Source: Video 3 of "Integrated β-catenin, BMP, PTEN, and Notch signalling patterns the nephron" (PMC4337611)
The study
The authors culture whole embryonic mouse kidneys (dissected at E12.5) on porous membranes, raise or lower β-catenin signalling with small molecules or mutations, and test what this does to the developing nephrons.

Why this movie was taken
It is part of checking what the drugs do. CHIR (CHIR99021) inhibits GSK-3β and is used to raise β-catenin signalling. The kidneys carry Six2-GFPCre and a Rosa26-tdRFP Cre reporter. Green (GFP) marks cells expressing Six2, the nephron progenitors; red (tdRFP) permanently marks cells that have had Cre activity, and their descendants. Top row: control medium (CTRL). Bottom row: 1.5 µM CHIR. Columns, left to right: merge of both colours with brightfield, green plus red, red alone, green alone. The printed clock runs from 0 to 2820 min (47 h), about 20 min per frame as worked out from the frame count. Scale bars 250 µm. It is not stated whether 0 min is the moment CHIR was added.

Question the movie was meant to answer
Where are the Six2-expressing cells and their descendants over time, in control medium and in CHIR?

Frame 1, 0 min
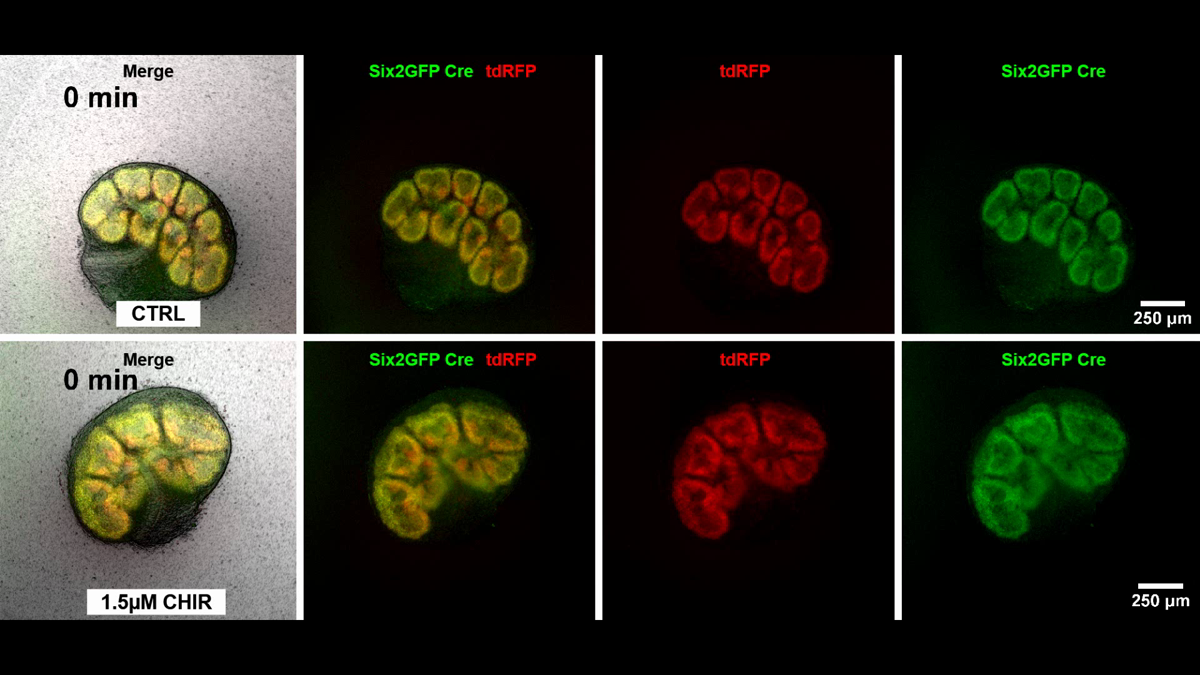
Each of these cultured kidneys is building nephrons through an exchange between two tissues. The ureteric bud, the branching epithelium that becomes the collecting ducts, ends in tips, each wrapped in a cap of Six2-expressing nephron progenitors. From other work, Six2 holds cap cells in the progenitor state, while Wnt9b from the bud acts through β-catenin, supporting renewal or, with stronger signalling, starting differentiation. Induced cells gather beneath the tip, lose Six2 and become epithelial renal vesicles. CHIR blocks GSK-3β, which normally marks β-catenin for destruction, so the movie asks whether progenitors and their descendants keep this arrangement when the signal is raised.

Both kidneys have already branched and formed caps. GFP and tdRFP largely coincide in rims around dimmer centres, where the unlabelled bud tips probably lie, and dark clefts, presumably stroma, separate neighbouring caps. So Cre has already marked most progenitors. Patches richer in tdRFP than GFP on the inner sides of caps, clearest in the CHIR kidney, are probably descendants beginning to lose Six2. The control has about a dozen compact caps and the CHIR kidney fewer, broader ones; with drug timing unstated, this may simply be variation between kidneys.

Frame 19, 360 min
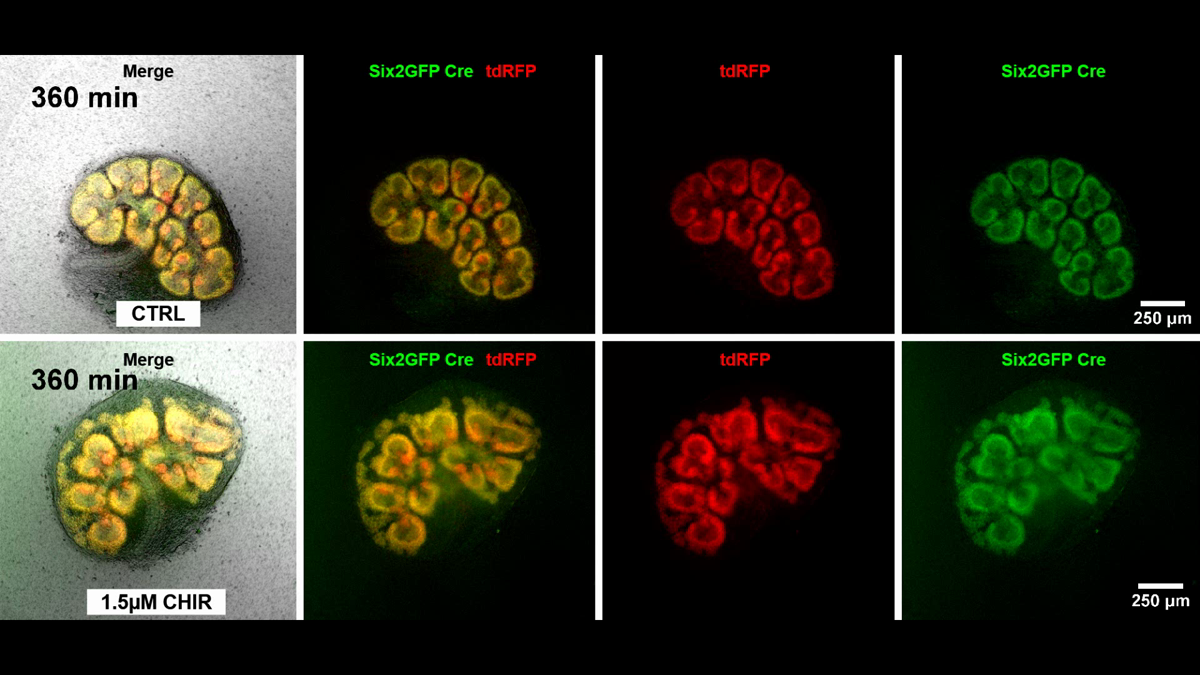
The two kidneys now handle their progenitors differently. In the control, the caps stay as continuous Six2-expressing rims while several become notched or split into lobes, as expected if the bud tips beneath are branching and dividing their caps between daughter tips. Compact spots rich in tdRFP but poorer in GFP sharpen at the inner cap borders, probably induced cells aggregating toward renal vesicles.

In CHIR, the outer cap layer breaks up. Its edge is ragged by about 180 min, and by 360 min small clumps sit beyond the main caps, separated by unlabelled gaps. They carry both GFP and tdRFP, so progenitors have changed position without evident loss of Six2. Raised β-catenin may make them cohere with one another and leave the tip, perhaps as an early step of induction; flattening of a thicker kidney could contribute. Inner CHIR caps have also resolved into smaller units, so the earlier "fewer, broader" impression partly reflected overlapping tissue.

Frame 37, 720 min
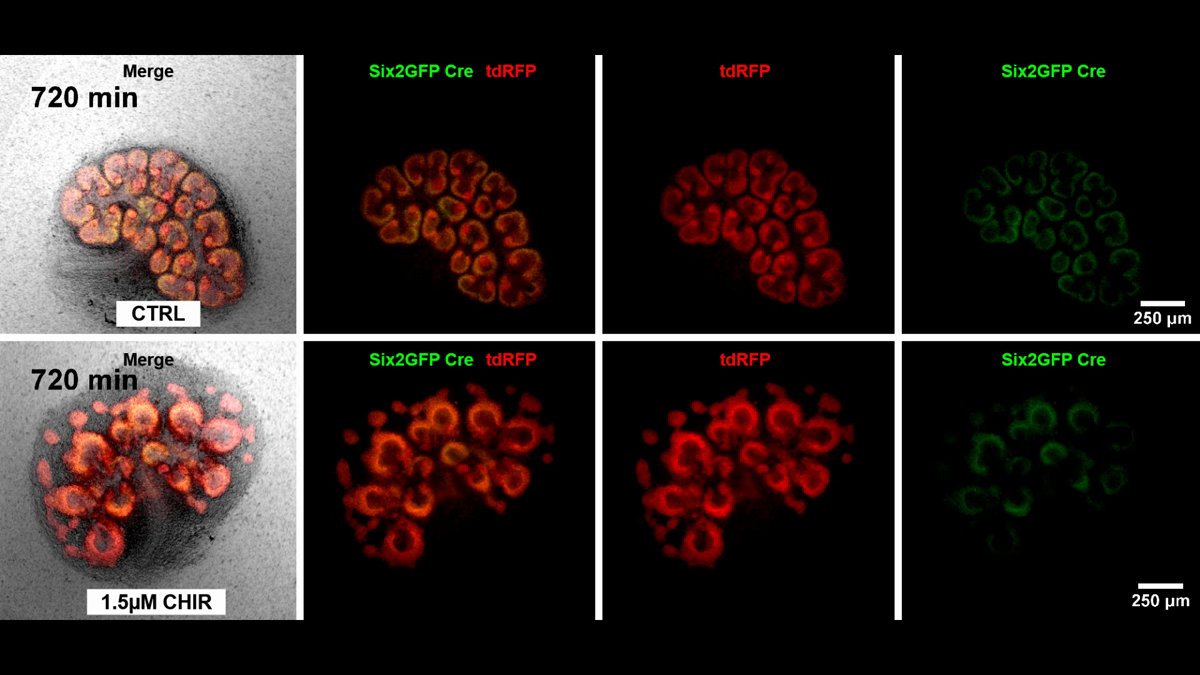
In CHIR, progenitors are separating from the ureteric bud as cohesive groups: the outer clumps round up, become isolated and end roughly 80 µm farther from the kidney's centre, while the tissue around them spreads. Flattening alone would not easily round them up, so this favours stronger adhesion among the cells. In isolated progenitors, strong CHIR does cause aggregation, which needs β-catenin and cadherins (PMC11463967). Up to 660 min the clumps hold as much GFP for their tdRFP as the collars do, and that ratio falls in both by about the same share, more than in the control. Six2 is therefore probably declining everywhere in the CHIR kidney, with no sign yet that leaving the bud speeds it up.

At 720 min the clumps seem almost without GFP, whereas crescents persist along the inner faces of the caps, next to the presumed tips. But GFP drops abruptly in both kidneys, as if a constant amount were removed, and this hides the dimmer clumps first, so the contrast does not show that the bud protects Six2.

The control keeps thin, continuous Six2-expressing rims that fold into more lobes and C-shapes, fitting continued tip branching. tdRFP-rich, GFP-poor spots lie inside these folds, probably induced descendants, so here Six2 loss stays confined beneath the tips.

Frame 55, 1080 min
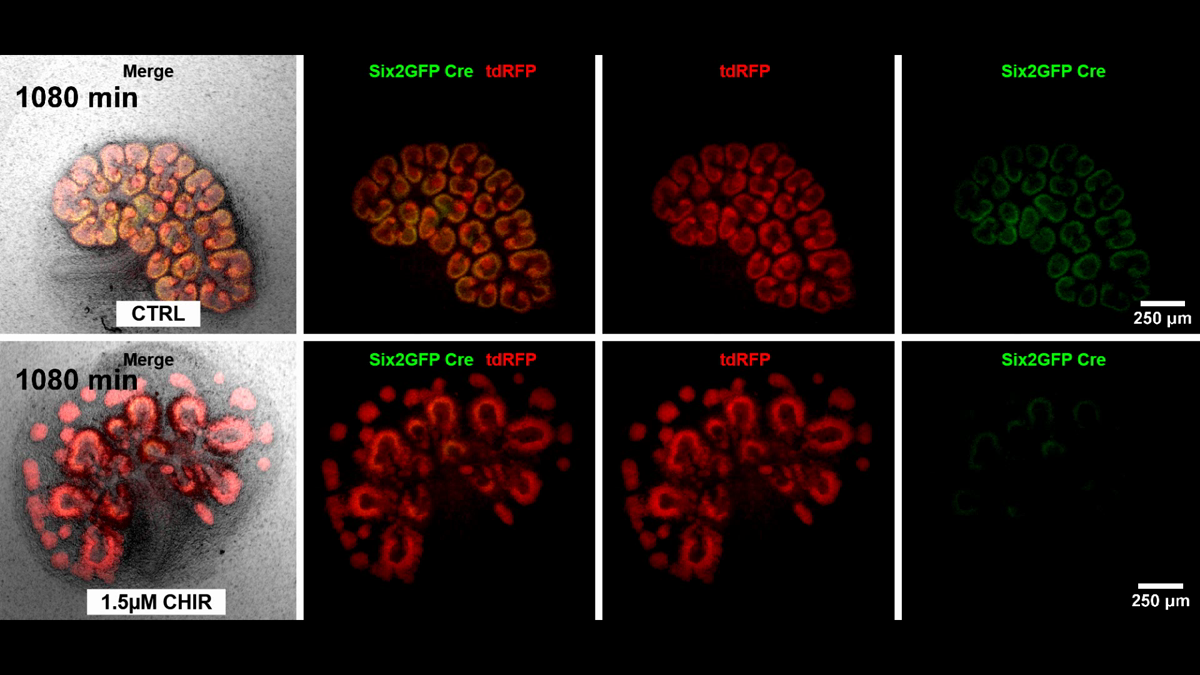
In CHIR, Six2 expression is now failing even beside the bud. The GFP crescents on the inner cap faces fade in stages, most clearly after about 900 min, and only faint arcs remain by 1080 min. GFP flickers in both kidneys, but the control rims recover to about their 900 min level while the CHIR crescents end at roughly half of theirs, so this is a real loss. tdRFP stays strong around the same tips, so the descendants are still there: they have probably begun to leave the progenitor state rather than died, perhaps because sustained β-catenin activity pushes them toward differentiation. The detached clumps drop below GFP detection over the same hours. They were dimmer to begin with, so whether the bud delays Six2 loss cannot be judged from this order. The clumps stay cohesive and become rounder and better separated, but show no clear epithelial structure at this resolution.

The control's Six2-expressing rims divide into more, smaller units, consistent with continued branching. tdRFP-rich, GFP-poor spots persist in their folds, so progenitors are maintained while some descendants probably differentiate.

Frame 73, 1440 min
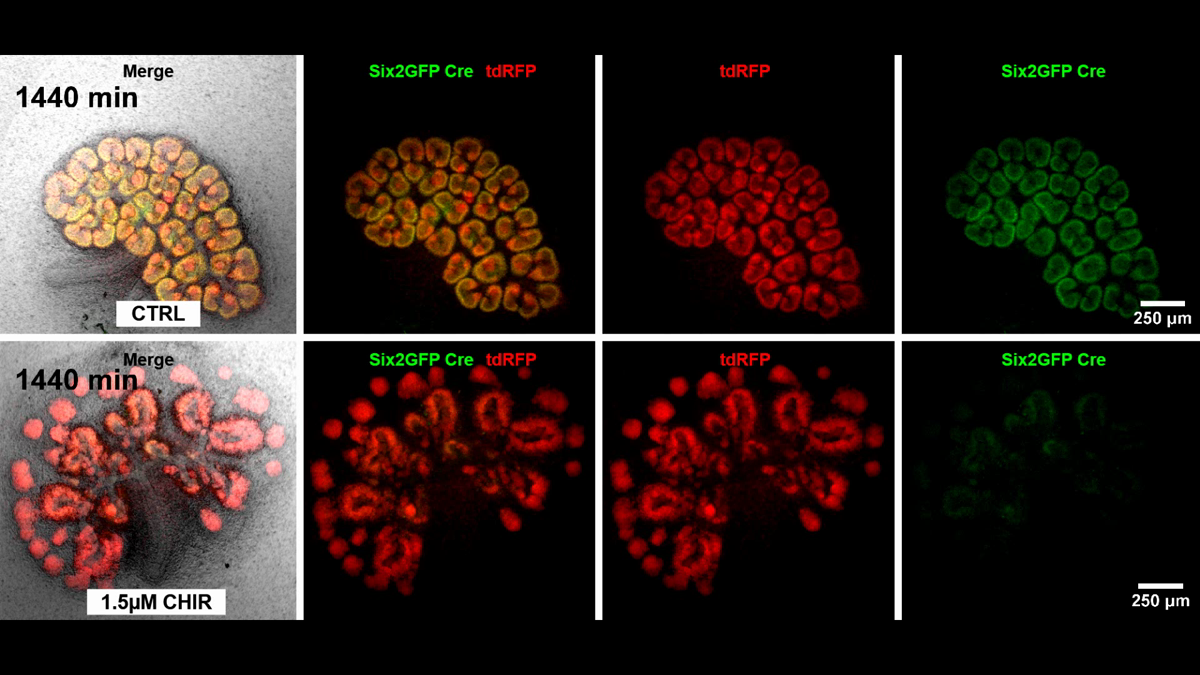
In CHIR, the descendants around the bud tips are now reorganising. The smooth tdRFP collars become thicker and ragged, and their inner faces turn wavy and broken, with several dividing into small lobes. These cells are probably clustering as the outer ones did, perhaps through β-catenin-driven induction. The detached clumps look larger and rounder and their tdRFP brightens until it matches the collars, through growth, compaction or fusion, but no epithelial structure can be resolved.

Six2 expression next to the bud stays weak and becomes patchy, but it has not gone. When detection improves around 1260–1320 min the arcs reappear, and a trace of GFP returns to some outer clumps. The arcs are now clearly brighter than clumps with equally strong tdRFP, which is better evidence that some cells near the bud hold Six2 longer. Both are well below their 660 min level although control GFP is as bright as it was then, so the loss is real. By 1440 min the control is well above its 1080 min level, while CHIR has gained much less.

The control keeps continuous Six2-expressing rims as caps enlarge slightly and notches deepen. Compact tdRFP-rich spots persist inside the folds, so renewal and probable differentiation remain spatially separated.

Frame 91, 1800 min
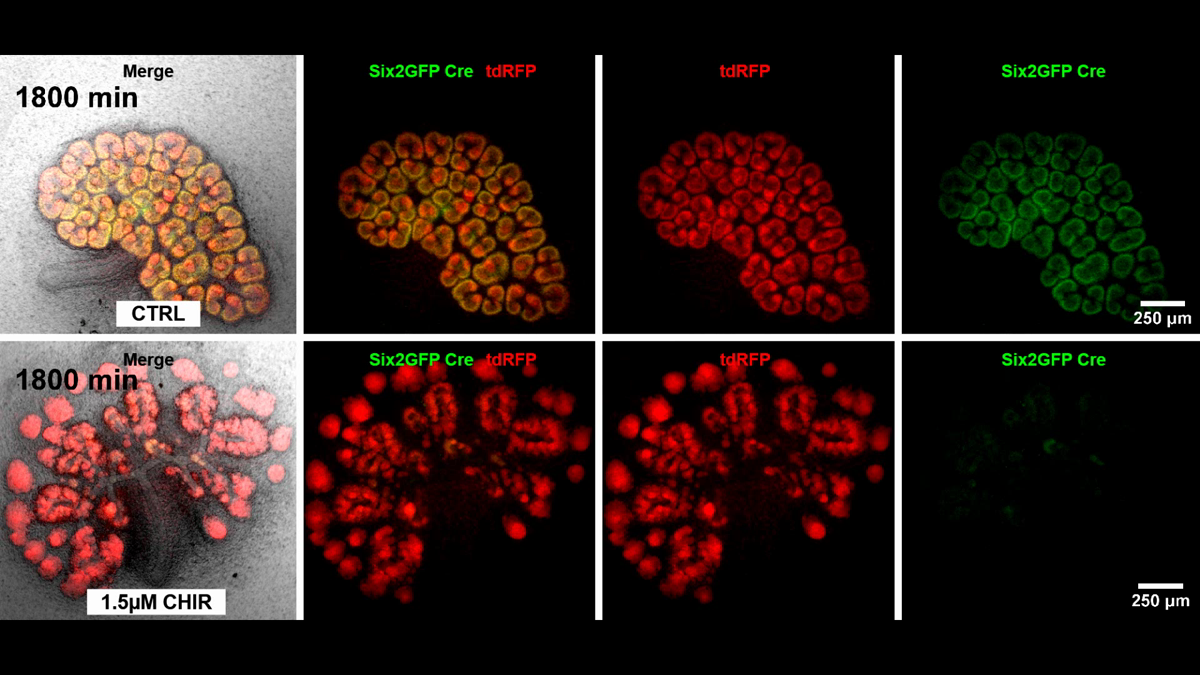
In CHIR, the descendants around the bud tips are breaking up into many small clusters. By about 1560–1620 min the thick tdRFP collars are scalloped, and by 1800 min several are rings of bead-like lobes around a dark centre, while one group nearer the ureter has split into separate clumps. The regular spacing and strong tdRFP suggest that cells are aggregating locally rather than disintegrating, probably as β-catenin drives induction in many places at once. Whether these beads are becoming epithelial vesicles cannot be told here. The outer clumps stay rounded and enlarge slightly.

Six2 expression beside the bud weakens further: at 1680 min, when control GFP is bright, the CHIR arcs are still faint. By 1800 min GFP has dipped in both kidneys, and the clearest remnant in CHIR is a few small patches near the central stalks, perhaps progenitors that respond later or less strongly.

The control keeps its Six2-expressing rims as they subdivide into more lobed caps and the kidney expands modestly, with tdRFP-rich spots still in the folds.

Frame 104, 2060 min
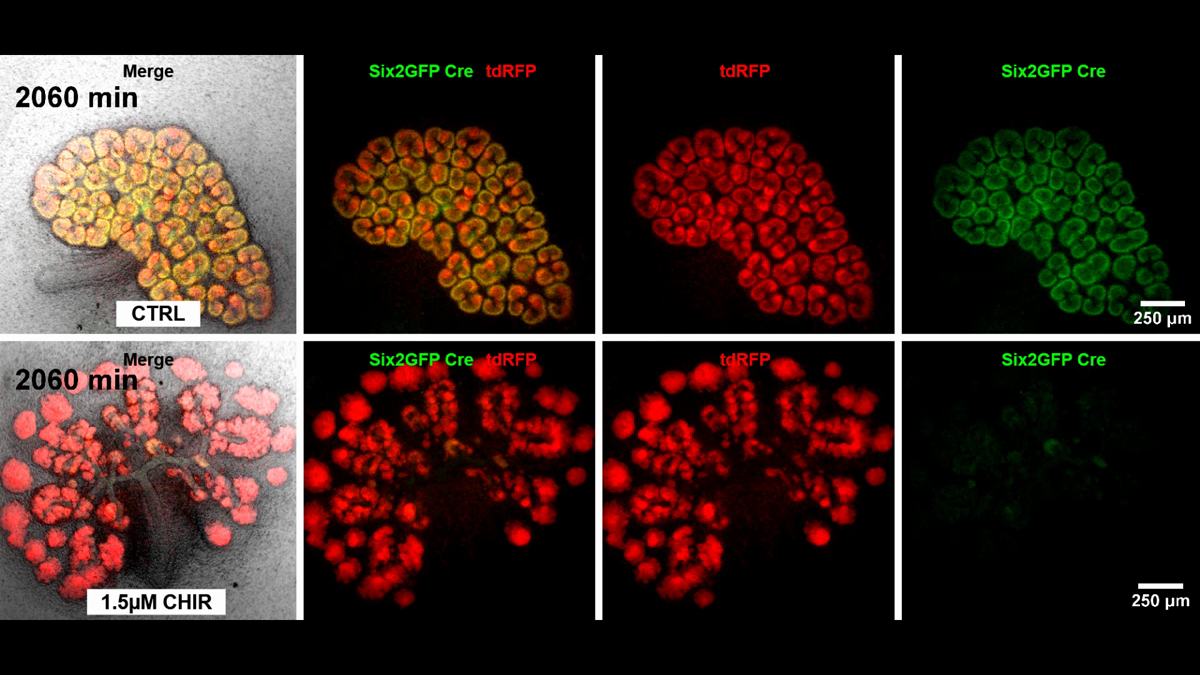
In CHIR, the descendants around the bud tips continue to gather into separate clusters. The collar above the central stalks changes from a ring around a dark centre into bead-like groups with deeper gaps, and the collars on either side become more lobed while their centres narrow. The change is gradual and tdRFP stays strong, which supports local aggregation over disintegration. Sustained β-catenin is probably still driving induction at many sites, but no lumen or epithelial wall can be resolved. The outer clumps widen slightly with softer edges, perhaps by spreading on the membrane.

Six2 expression around most CHIR tips is now close to undetectable: at 1980 and 2060 min, when control GFP is bright, there is only faint haze where the arcs used to be. A similar haze follows the ureteric stalks, which lack tdRFP, so it is probably epithelial autofluorescence. The small patches beside the stalks are several times brighter, carry tdRFP and persist through the interval's dim phases, so a few cells there really do hold Six2 longer.

In the control, Six2-expressing rims stay continuous as caps notch a little further. At the end farthest from the lower lobe, however, the outer caps now show about two-thirds of the GFP per tdRFP seen in the interior. Six2 may be weakening there while progenitors are maintained elsewhere.

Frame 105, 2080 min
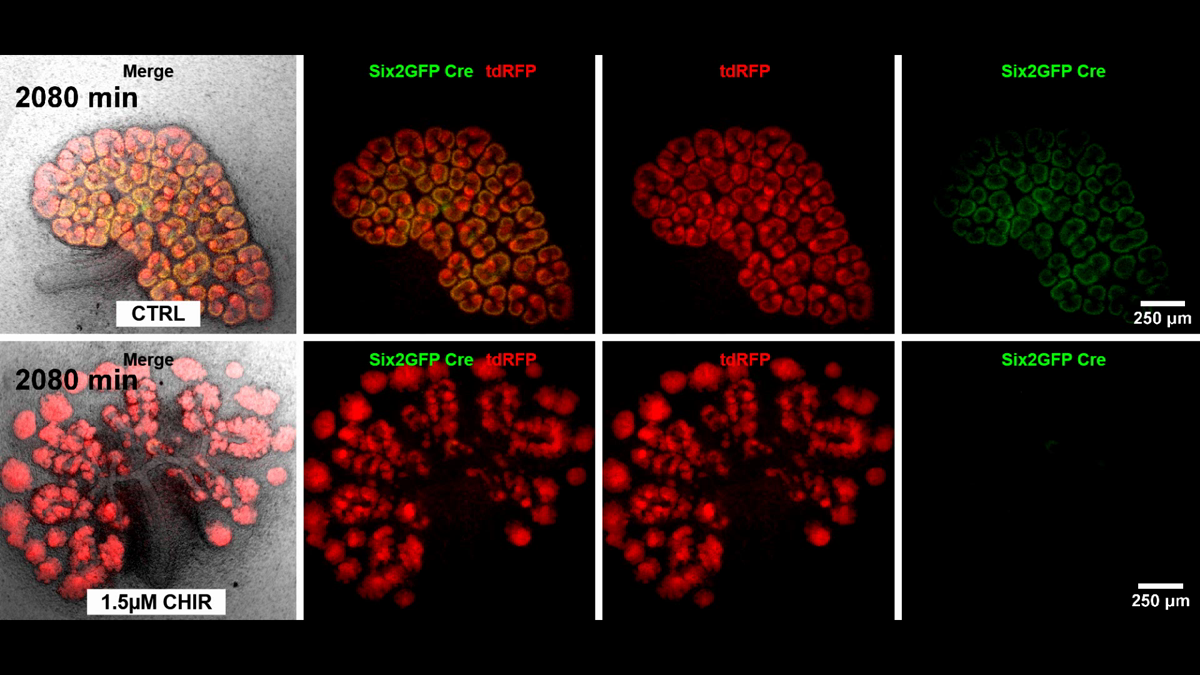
Neither kidney visibly changes its organisation over these 20 minutes. GFP falls sharply in both at once, and tdRFP dims by about an eighth in both while the marked descendants keep their positions and shapes. Cells would be unlikely to clear existing GFP this fast, even if Six2 transcription stopped, and a permanent lineage mark should not dim with it, so this is another dip in detection rather than progenitors differentiating.

The control still shows the same C-shaped and lobed Six2-expressing rims, only thinner and fainter. The rims fade most in caps along the kidney's outer margin. Those at the end farthest from the lower lobe already had less GFP for their tdRFP before the dip, so the dip exposes a weaker Six2 signal there rather than creating it. tdRFP still outlines these caps, so the lineage is present.

In CHIR, the haze around the bud tips disappears and the patches beside the central stalks shrink to a barely visible trace. Their Six2 signal is low enough for a deep dip to hide most of it. The beaded clusters and outer clumps keep strong tdRFP, so the descendants remain in place.

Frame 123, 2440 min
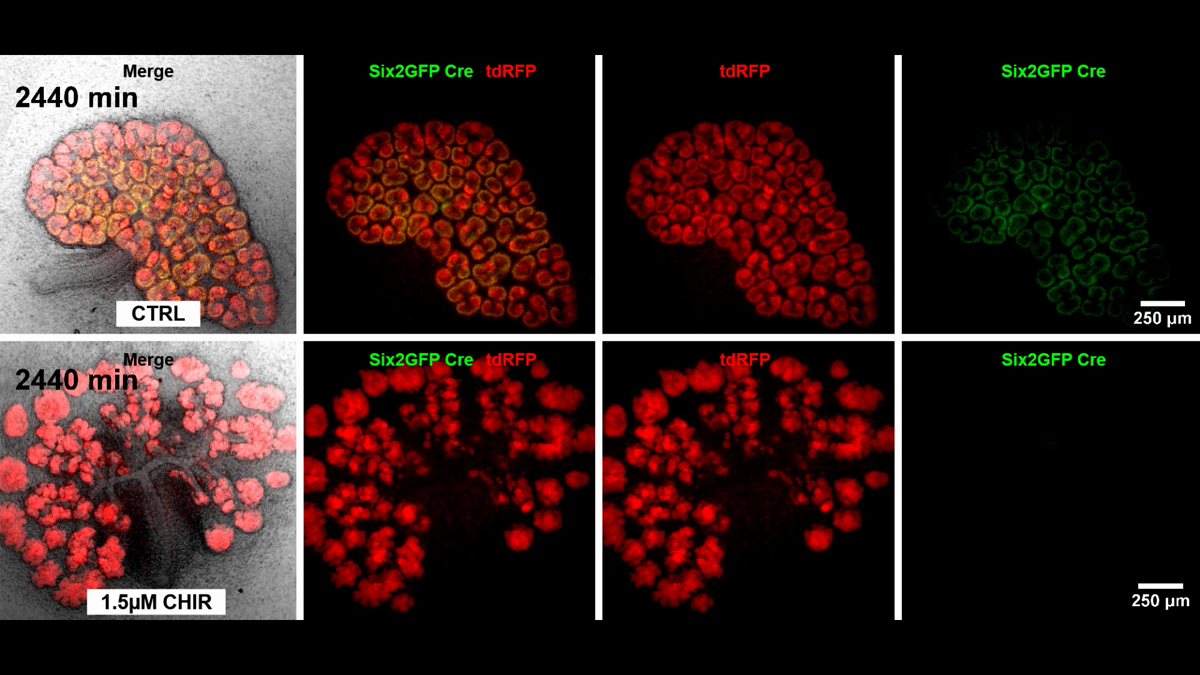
In CHIR, the descendants keep condensing into separate clusters, and the collar shape around the bud tips is being lost. The long ring in the group farthest from the ureter on one side gradually narrows its dark centre as its beads crowd inward, while other collars resolve into knots of lobes. Several outer clumps widen and their margins become scalloped without coming apart, so their cells still cohere. Sustained β-catenin probably still drives this local cohesion, but no lumen or epithelial wall can be resolved.

The last Six2 signal beside the central stalks flickers at the detection limit and is almost gone by 2440 min. Control GFP is also dim but still traces its caps, so remaining CHIR progenitors must be very few or express very little Six2.

The control expands slightly, and its Six2-expressing rims divide into shorter, more numerous arcs around tdRFP-rich interiors. This fits continued branching with progenitors retained. Rims at the outer margin stay faint, most of all at the end farthest from the lower lobe. Their tdRFP is only slightly below the interior's, so poor detection alone is unlikely to explain this, although dim detection exaggerates it.

